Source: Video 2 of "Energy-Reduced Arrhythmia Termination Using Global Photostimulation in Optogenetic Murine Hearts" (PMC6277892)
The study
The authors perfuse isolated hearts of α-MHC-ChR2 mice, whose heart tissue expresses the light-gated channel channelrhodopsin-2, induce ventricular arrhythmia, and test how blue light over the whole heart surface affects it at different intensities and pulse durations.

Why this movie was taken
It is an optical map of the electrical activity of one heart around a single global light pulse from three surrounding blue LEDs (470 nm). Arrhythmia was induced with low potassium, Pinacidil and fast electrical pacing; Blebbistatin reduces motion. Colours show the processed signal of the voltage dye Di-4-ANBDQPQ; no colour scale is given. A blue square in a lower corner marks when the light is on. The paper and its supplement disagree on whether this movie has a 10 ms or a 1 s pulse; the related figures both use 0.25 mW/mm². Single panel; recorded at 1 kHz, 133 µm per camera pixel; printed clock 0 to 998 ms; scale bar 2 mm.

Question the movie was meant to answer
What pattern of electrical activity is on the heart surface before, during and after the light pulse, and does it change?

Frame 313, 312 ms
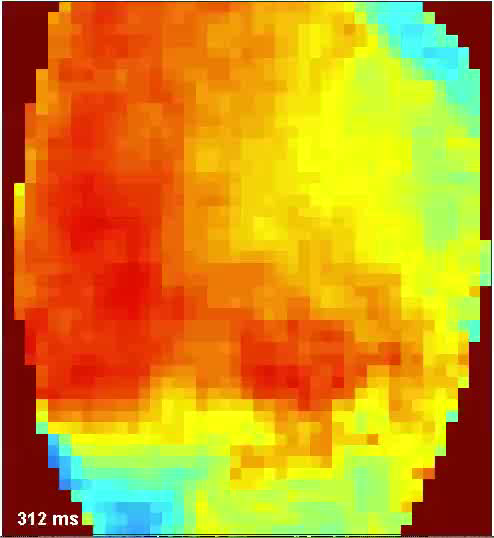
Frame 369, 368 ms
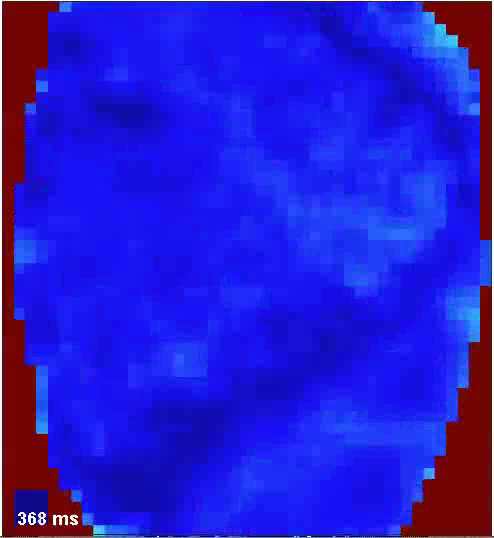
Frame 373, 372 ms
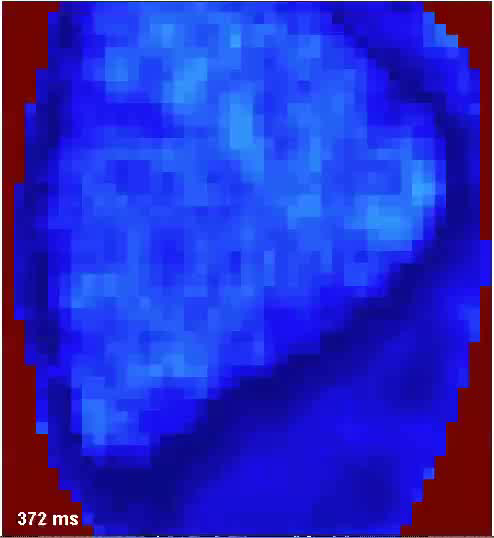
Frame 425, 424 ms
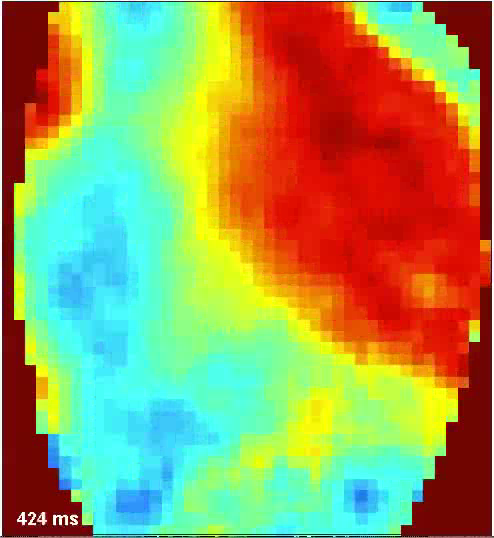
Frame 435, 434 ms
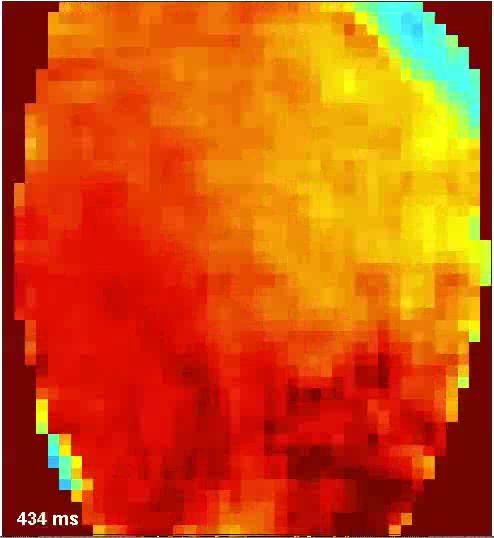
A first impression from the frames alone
The next wave enters from the same two margins despite shared surface depolarisation, as if a driver out of view outlived the light. Seen: by about 382 ms nearly all visible muscle is depolarised together, and it repolarises together by about 408 ms. At 424 ms a new wave still enters from the same two margins in nearly the 304 ms arrangement, a patch at the first-wave margin plus two sites on the opposite margin. It arrives at about 418 and 422 ms, roughly 12–18 ms later than the earlier cycle length predicts, with no strong wave crossing the apex beforehand. Established: 470 nm light penetrates blood-free ventricular wall poorly. Inference: the visible surface was reset, but a source in the deeper wall, or less likely on a less illuminated surface, was only delayed. Termination would then be a two-step process, with the surviving source launching one wave that later failed. The three LEDs surround the heart, which makes wall depth a better refuge than simply the unseen back. A new focal beat using the same exits is the main alternative.

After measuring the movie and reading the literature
One delayed arrhythmia wave follows the light pulse
In one recording, a 10 ms blue flash left the visible mouse heart surface depolarised together, yet one more arrhythmia wave came in from the usual side about 17 ms late; where it survived cannot be told from this view, and the paper already shows the wave itself.

This rests on one wave after one pulse in one heart. Where activity survived could not be tested: no view of wall depth or the back exists.

Before the light, waves enter at the right margin every 55.2 ms (SD 2.3) and reach the left upper margin 8-13 ms later. The organising centre is not wholly hidden: the rhythm winds once around a point at the right apex in 6 of 6 cycles. The signal there is weak, so a line of block is possible.

The light marker shows at 360-368 ms, 15 ms after wave 7 entered, so much tissue was already excited. The deep-blue dip at 362-376 ms has the sign of unsubtracted blue light. By 384 ms the muscle is unusually uniform (SD 14, predicted 23), with the right margin more depolarised than expected (153 against 101), and the wave due near 400 ms is missing. The surface was altered, but not by light alone.

One wave then enters on the right at 416.7 ms, 16.8 ms late. Its order matches the old arrhythmia (r=0.93) and opposes the ~934 ms beat (r=-0.73). Against a simple repeat, that r is just below all six ordinary beats, the spread takes 10.3 ms instead of 16-24.5 ms, the second left site lies about 2.3 mm nearer the apex, and the apex fires late with no precursor.

The delay has a possible local account. The right side recovers late, and the wait from recovery to the wave is as usual in 11 of 12 region-threshold tests (slightly shorter in 1). At central and left regions it is longer than ever before in 14 of 16. A driver need not have been slowed. A reset focus is also possible, since 57 ms after light onset is about one cycle.

Depth is not favoured over unevenly lit surface: the paper's own global photostimulation map spreads from a corner over about 16 ms.

Neither other movie (0 of 2) repeats this; under 1 s light left-sided waves continue nearly on time.

The paper prints this wave (Fig. 5 III) as collision and annihilation, and such late last peaks are common in its Fig. 4D. The nearest paper, PMC10729946, describes a prolonged last excitation and depth resisting surface synchronisation. What remains new is small: preserved order, the measured delay with its match to right-side recovery, and the lost apical precursor. The observation is mostly sound; the hidden-driver reading is plausible and unproven.

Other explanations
1. New focal or light-triggered beat using the same side (0.2). For: 57 ms after light onset, close to one cycle, as a reset focus would give; fast broad spread; shifted left site; Fig. 1B shows a light-triggered beat can spread from one corner. Against: order still r=0.93 with the arrhythmia. Not excluded.
2. Conducted atrial beat (0.05). For: the upper-right corner, probably atrium, rises after the light. Against: corner beats near 580, 670 and 835 ms, 3 of 3, have no prompt ventricular response; wave 8 is anticorrelated with the ~934 ms beat.
3. Little reset at all: wave 7 plus subtraction error (0.1, partly true). For: wave 7 preceded the pulse; artefact at 362-376 ms; left recovery is only slightly later than usual. Against: the right side and the low SD depart from prediction, and the expected ~400 ms wave is absent.
4. Splice or display artefact (<0.02): no repeated frames at the threshold used; full amplitude; present in the paper's traces and MAP.

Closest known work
Nearest, opened by passages: PMC10729946, same group, model and LED layout. It reports non-instant termination with a prolonged, near-whole-surface last excitation, and argues depth lets scroll filaments 'resist removal by surface synchronization'. Differs: long low-intensity light, no tracking of entry sites after a brief pulse. PMC6277892 (source, opened): same wave, without entry-site or delay analysis. PMC6563676 (review, opened by passages): epicardial light must depolarise transmurally to stop mid-wall and endocardial propagation; brief pulses fill the excitable gap. PMC5066272 (opened by passages): patterned ChR2 light in mouse VT; passages read describe no delayed same-exit wave. Left as new, in one event: preserved order with a 17 ms delay matching right-side recovery, and loss of the apical precursor. PMC7840178, PMC8435849, PMC8787046 seen in search results only.

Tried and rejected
Atrial origin: corner beats 3 of 3 without prompt conduction, pattern opposite to the ~934 ms beat. Timing of the light response inside 362-376 ms: unreadable. Repeat in Video_3: none. Longer action potential of wave 8 as the reason it is the last: duration above level 130 is 23-29 ms against 19-31 ms before, so not shown with this proxy. Late recovery as a whole-surface effect: rejected; it is clear on the right only. Limits: colour inversion is approximate (median colour distance 25), so levels are relative; every second frame was used, so timings carry about 1-2 ms error.

